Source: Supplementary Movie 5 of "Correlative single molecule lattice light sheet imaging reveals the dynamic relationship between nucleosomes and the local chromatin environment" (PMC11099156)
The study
The authors image living cell nuclei by lattice light sheet microscopy to relate nucleosome motion, nuclear protein diffusion and transcription to local chromatin density.

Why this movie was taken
To view transcription of one endogenous gene together with chromatin in a live cell. It shows an MCF7 nucleus with 24 MS2 stem loops inserted in the 3' end of the oestrogen-responsive TFF1 gene. Cells were hormone-depleted, then given 1 nM β-estradiol just before imaging. Left: GFP-MCP, which binds MS2 RNA and concentrates into a bright spot where TFF1 is transcribed. Middle: chromatin (the label should be the DNA dye SiR-Hoechst). Right: the nucleus divided by chromatin intensity into chromatin density classes (the paper uses seven, 1 sparsest to 7 densest); the colour key is not given, and blue fills the area outside the nucleus. A green circle is drawn in some frames, presumably marking a detected GFP spot. Seven frames, 0 to 9 min by the printed clock; no scale bar. Whether this is a slice or a projection is not stated.

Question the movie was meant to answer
How does TFF1 transcription change over time, and what is the chromatin density where it occurs?

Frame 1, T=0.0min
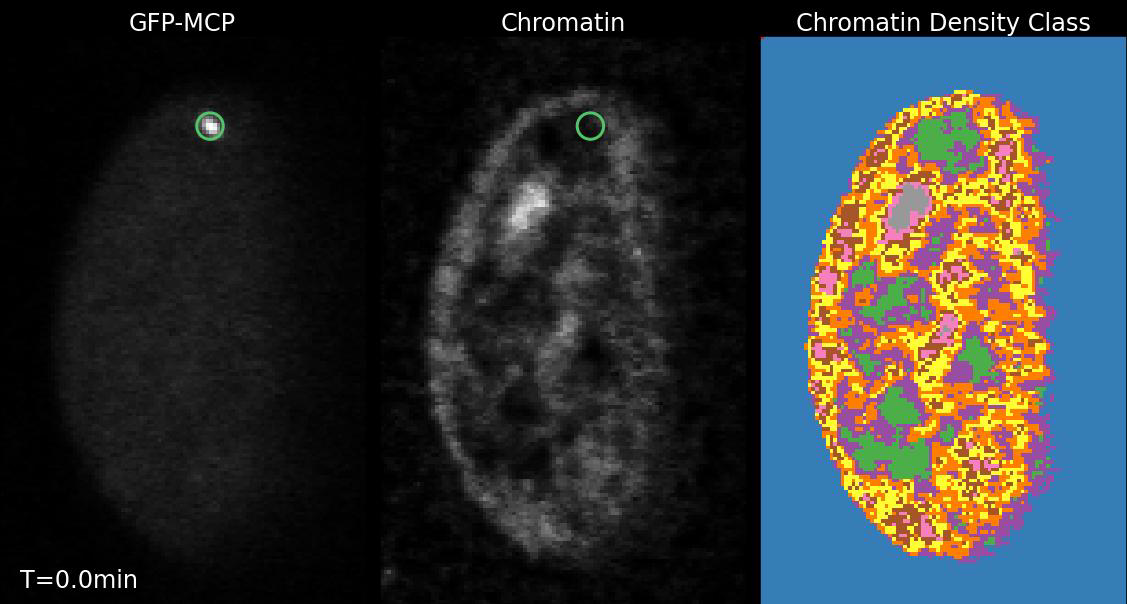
This is the nucleus of a living breast cancer cell responding to oestrogen. Estradiol binds oestrogen receptor α, which is known to bind response elements near TFF1 and recruit coactivators and RNA polymerase II. TFF1 is then transcribed in intermittent bursts. Because the MS2 loops lie in the gene's 3' end, GFP-MCP reports polymerases that have nearly finished the gene, plus transcripts not yet released. The experiment asks how this output varies and how compact the surrounding chromatin is.

TFF1 is already active at the first time point: nascent RNA has gathered GFP-MCP into one compact focus near a nuclear pole, above a dim pool of mostly unbound GFP-MCP filling the nucleus. Whether this is a very fast hormone response or activity left from before hormone addition cannot be told from one frame.

Chromatin forms a dense peripheral rim, internal strands and one very compact clump, probably heterochromatin, with DNA-poor pockets between them. TFF1 sits between the rim and one of these pockets: the class map puts about a quarter of the RNA signal in the sparsest nuclear class and about half in the next one up. The pocket is probably interchromatin space; in other MCF7 cells, TFF1 moves closer to interchromatin granules on acute estradiol (PMC12393356). Nucleoli also look DNA-poor, however. At this resolution, the gene's own nucleosomes could still be locally folded.

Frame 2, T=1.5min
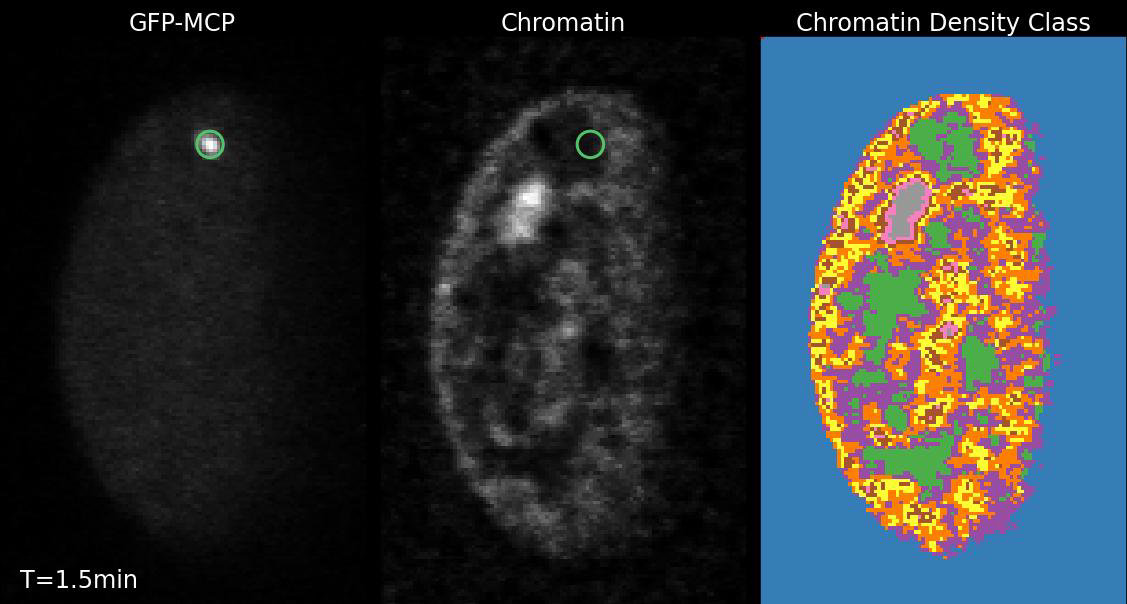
TFF1 stays active: nascent RNA still holds GFP-MCP in one compact focus about as bright as before. At typical elongation rates of a few kilobases per minute, polymerases could cross this short gene within this interval, so the signal probably includes newly made transcripts. Slow release of older ones could also sustain it.

The active site has moved inward from the nuclear pole by roughly 4% of the nucleus's length, while the dense clump and the nuclear outline have shifted much less. The locus therefore probably moved relative to nearby chromatin, as tethered chromatin does by constrained diffusion, though tilt or a focus change could contribute. It remains in the same DNA-poor pocket, still in or beside the sparsest class.

Chromatin elsewhere is rearranged: a central pocket has widened and fewer regions fall into dense classes. Genuine chromatin movement is possible, but a shifted imaging plane, dye fading or intensity-based class cut-offs could do this too, so it is not evidence of hormone-driven opening.

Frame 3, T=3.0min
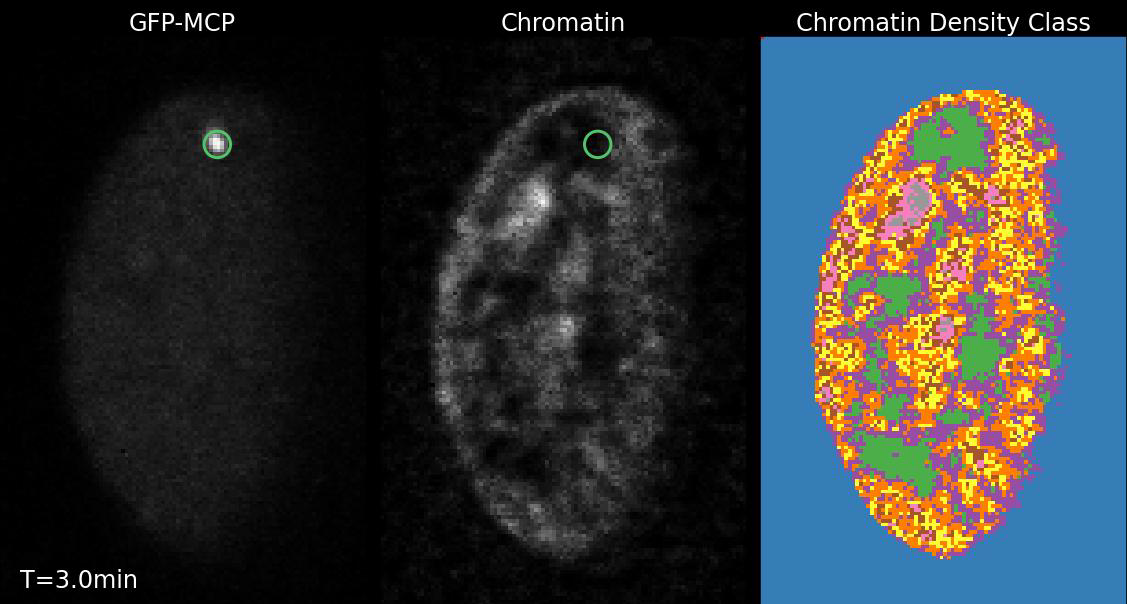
TFF1 is still being transcribed at 3 min: GFP-MCP remains held on nascent RNA at one focus, perhaps slightly smaller and dimmer than before. That could mean fewer nascent transcripts, but the difference is too small to distinguish from focus or noise, and nothing suggests the burst has ended.

The active gene has barely moved relative to its surroundings. Its small sideways shift is largely shared by the nuclear edge and the dense clump, so most of it is probably whole-nucleus drift, unlike the larger inward step before. TFF1 stays in the same DNA-poor pocket, within the sparsest class but near its border with denser chromatin.

Elsewhere, the central pocket has narrowed again and dense classes have spread, while the top class has shrunk within the clump. This reversal argues against progressive, hormone-driven opening and against dye fading as the sole cause. Fluctuating chromatin, a changed imaging plane or shifting intensity cut-offs remain possible, while transcription continues throughout.

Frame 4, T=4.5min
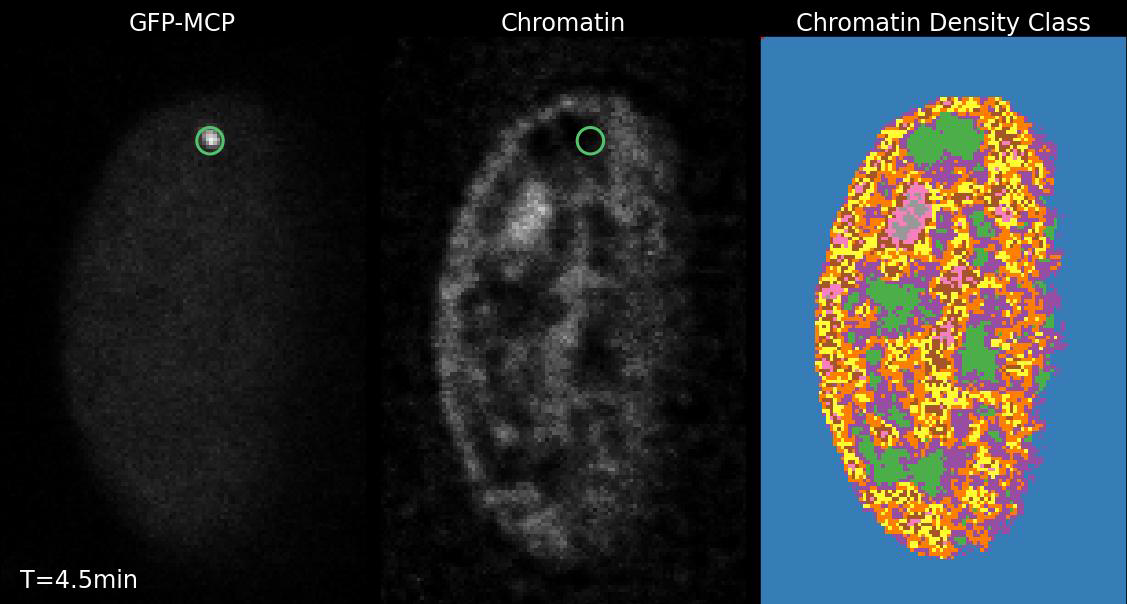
TFF1 keeps transcribing at 4.5 min, with nascent RNA still holding GFP-MCP in one compact focus. Its peak is about a tenth dimmer than at 3 min, which could mean fewer transcripts on the gene. However, defocus could lower it too, so this is at most a hint that the burst is weakening.

The active gene now lies closer to the nuclear pole, by about 2% of the nucleus's length, recovering part of its earlier inward step. The pole's edge and the dense clump shift the opposite way, so simple drift of the whole nucleus cannot explain this. Back-and-forth motion fits a locus tethered within its chromatin, though slight nuclear tilt or deformation remains possible.

TFF1 is now surrounded by the emptiest chromatin so far: almost the whole RNA focus lies in the sparsest class, compared with about three quarters at 3 min. The DNA-poor pocket still shows two very dark lobes, but the strand between them is thin and itself falls in the sparsest class. TFF1's output has edged down, not up, as its surroundings thinned, so lower local density does not by itself raise transcription here.

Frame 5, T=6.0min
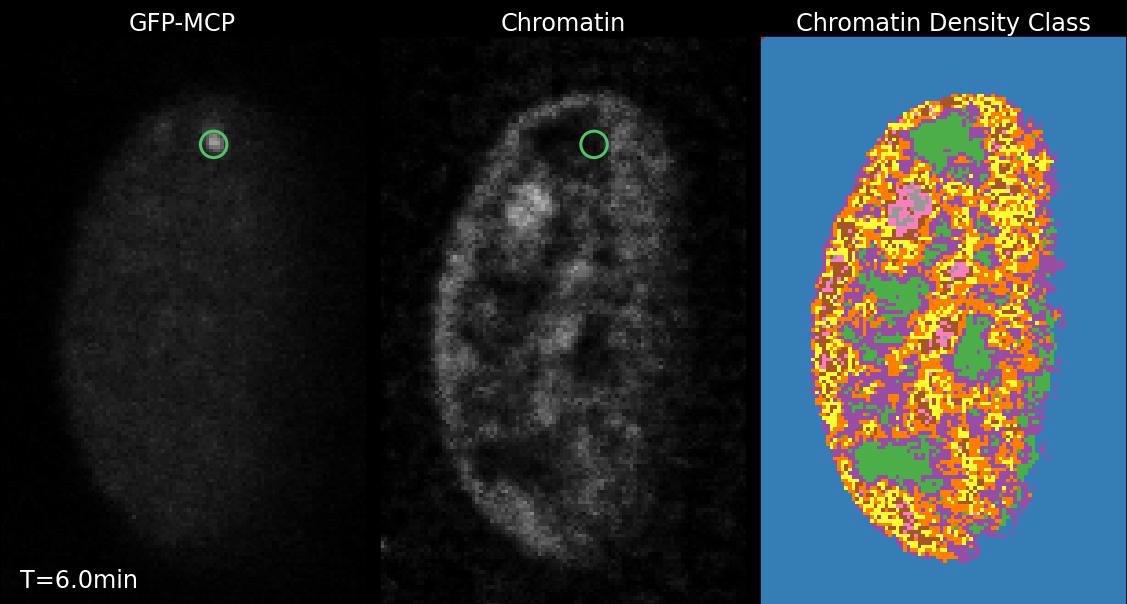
TFF1's output is falling: the GFP-MCP focus has lost about a third of its 4.5-min brightness, while the diffuse nuclear GFP-MCP is nearly unchanged. General bleaching or loss of GFP-MCP therefore cannot explain it. Most likely fewer polymerases are entering the gene while finished transcripts are cleaved and released, taking their bound GFP-MCP with them. A second, much fainter GFP-MCP dot appears in the far side of the same pocket, about a tenth of the nucleus's length from TFF1. It might be a released transcript or another tagged allele, but one frame cannot separate these from noise. The main focus has not broadened, though it could still be slipping out of the light sheet, which would exaggerate the drop.

The active gene again lies slightly farther from the nuclear pole, by 1–2% of the nucleus's length, consistent with continued back-and-forth motion. Its DNA-poor pocket remains one continuous region, with the RNA focus straddling the border of the sparsest class and the next. The gene occupied a similar border at 1.5 min, when output was full. This fall therefore more probably reflects regulation at the promoter, such as reduced initiation, than closure of the surrounding chromatin, but the movie does not show the promoter.

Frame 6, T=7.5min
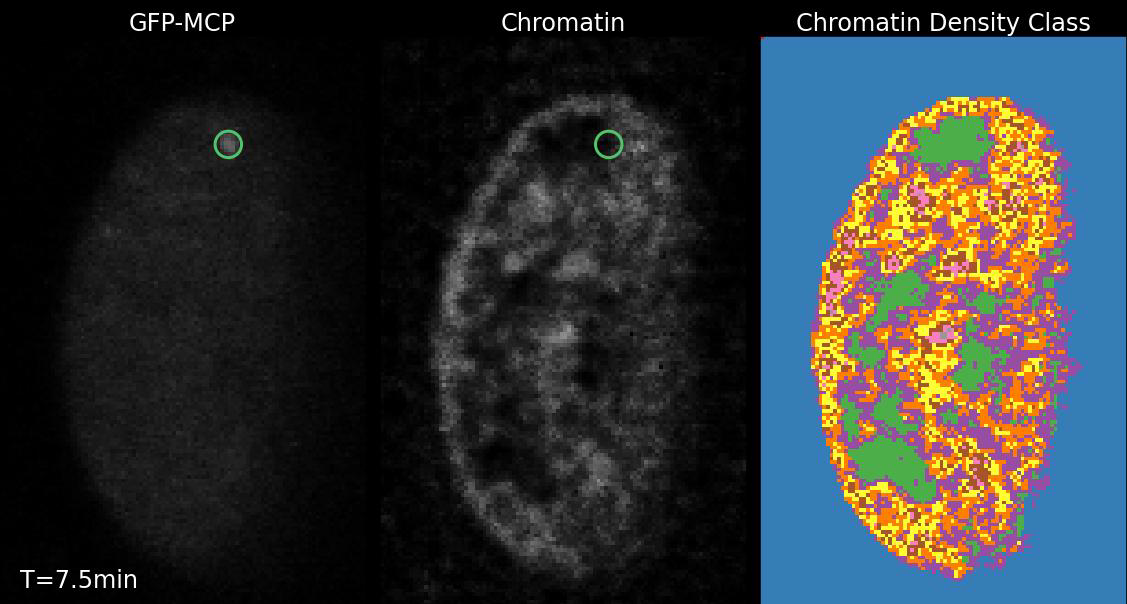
TFF1's output has probably fallen further: GFP-MCP on nascent RNA is down to roughly 30% of its starting brightness, in a focus still about three times brighter than the unbound nuclear pool, which has not dimmed. Some transcripts therefore remain at the gene, either from continuing low initiation or awaiting release.

A change of depth is now a stronger concern. The very compact clump near TFF1 has broken into weaker patches, and the nuclear outline has lengthened at the opposite pole. Heterochromatin rarely disperses this quickly, so the nucleus has more likely tilted or shifted in depth, which could also dim the RNA focus. The two have not faded in step, however: the clump lost about a sixth of its peak between 1.5 and 3 min, when TFF1's signal barely changed. The RNA focus has also stayed as narrow as before. A waning burst therefore remains the better explanation, though part of this interval's drop may be geometric.

The active gene has moved sideways by about 3% of the nucleus's length. Its DNA-poor pocket persists and extends the same way, leaving TFF1 at the border of the sparsest class. Chromatin has not visibly closed over the site as output falls.

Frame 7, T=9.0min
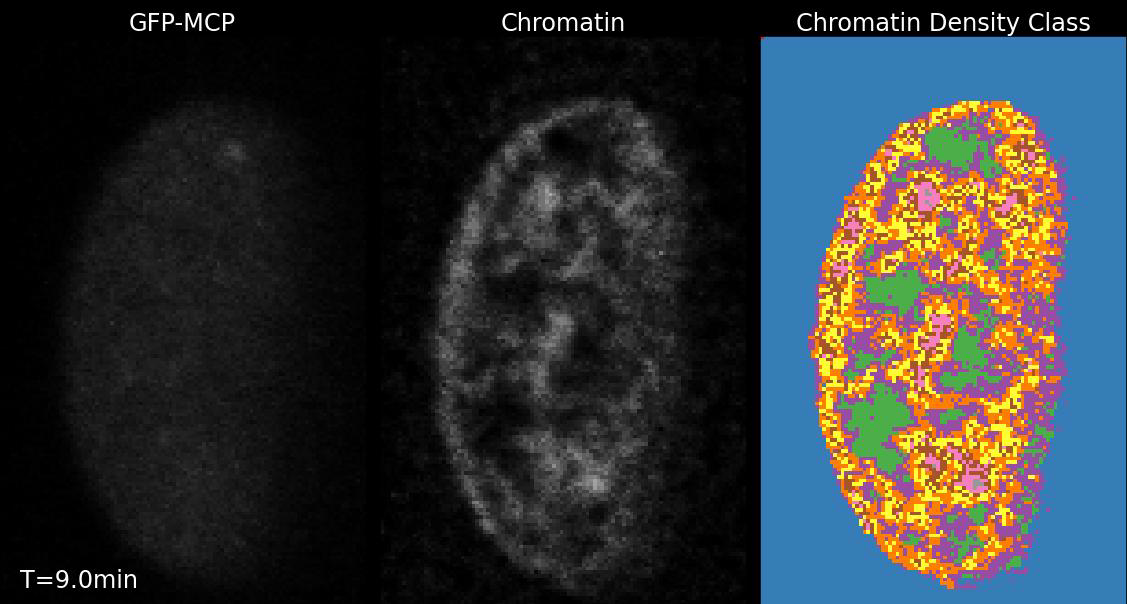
TFF1 is now at its lowest output but not fully off: a faint GFP-MCP focus, roughly a fifth of its starting brightness, still stands clear of the unbound nuclear pool near where the gene was last seen. It is no longer circled, presumably because it fell below the detection threshold. A few nascent or unreleased transcripts would explain this residue.

The compact clump has regained a small bright core, while the RNA signal has dropped further. The two changing in opposite directions weakens a shared depth shift as the explanation, although the locus could still lie partly out of focus. A burst ending through reduced initiation and transcript release remains most likely.

The focus moved by about 2% of the nucleus's length, partly with the nuclear edge. Its DNA-poor pocket has shrunk by about half, and the residual focus now lies just outside it, mostly in middle density classes, where chromatin is about as dense as the nuclear average. This is the first time TFF1 lies clearly outside the sparsest class. The shift follows the main drop in output, so it is unlikely to have started it, though it could accompany or reinforce the gene's shutting down. The offset is about one focus radius, so a small alignment error between channels could exaggerate it. In this one nucleus, output fell from high to intermediate while TFF1 was still in or beside sparse chromatin: low density may permit transcription, but did not sustain it.

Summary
Estradiol-bound oestrogen receptor is known to recruit coactivators and RNA polymerase II to TFF1, which is transcribed in bursts. Because the MS2 loops lie in the gene's 3' end, GFP-MCP reports nearly finished and unreleased transcripts. It marks output with a delay and does not show the promoter.

TFF1 was already active at 0 min and stayed near full output through 3 min, with a slight decline by 4.5 min. Its focus then fell in similar steps to a little over half its starting brightness at 6 min and about 30% at 7.5 min, leaving about a fifth at 9 min. The unbound GFP-MCP pool stayed nearly unchanged, so bleaching cannot explain this. Reduced initiation with continued transcript release is the likeliest cause, although a depth shift may have contributed.

Through 7.5 min, TFF1 lay in or beside one DNA-poor pocket near a nuclear pole, shifting back and forth by a few per cent of nuclear length. By 9 min the pocket had halved and the faint residual focus lay just outside it.

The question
The movie answers partly. TFF1 output was high from 0 to 4.5 min, fell from 6 min and was low at 9 min: probably the later part of one burst. Bursts of this gene average about 14 min after long estradiol treatment (PMC12268693), which fits. When this one began, and whether estradiol triggered it, cannot be seen.

Transcription occurred at or near the sparsest chromatin. TFF1 straddled the sparsest class and the next at 0 and 1.5 min, lay mostly within the sparsest at 3 min and almost wholly at 4.5 min, and was back at the border at 6 and 7.5 min. At 9 min, with output lowest, it lay mostly in middle classes, at about average nuclear density. Output did not follow density: it was full at the border and already slipping where chromatin was emptiest, and most of the fall came before the denser surroundings. Sparse surroundings therefore did not suffice to sustain output. One nucleus cannot show that they are required, and unresolved depth, spot-sized resolution and possible misalignment between channels limit the exact class.

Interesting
First, the pocket beside TFF1 persists for 9 min, and diffuse GFP-MCP shows no gap there. It could be protein-accessible interchromatin space, a nuclear speckle or a nucleolus. TFF1 is known to approach interchromatin granules on acute estradiol, but for another oestrogen-responsive gene, NRIP1, this proximity did not correlate with bursting (PMC12393356). Confidence in the pocket's persistence is good, but in its identity low. Co-imaging tagged SRRM2 and a nucleolar marker would test this.

Second, TFF1 shifts inward between 0 and 1.5 min more than nearby chromatin, partly returns by 4.5 min, then moves sideways by 7.5 min as output falls. NRIP1 is reported to move less during bursts (PMC12393356), yet the largest step here came at full output; nuclear tilt could mimic it. Confidence is low. Tracking a DNA-tagged TFF1 in 3D, with and without an initiation inhibitor, would separate these.

Third, the very compact clump fades gradually after 1.5 min, breaks up by 7.5 min and regains only a small bright core at 9 min, while the nucleus extends at the opposite pole. Tilt or a depth change is likelier than heterochromatin dispersal; confidence is moderate. Full 3D stacks with labelled HP1 and lamin would decide.

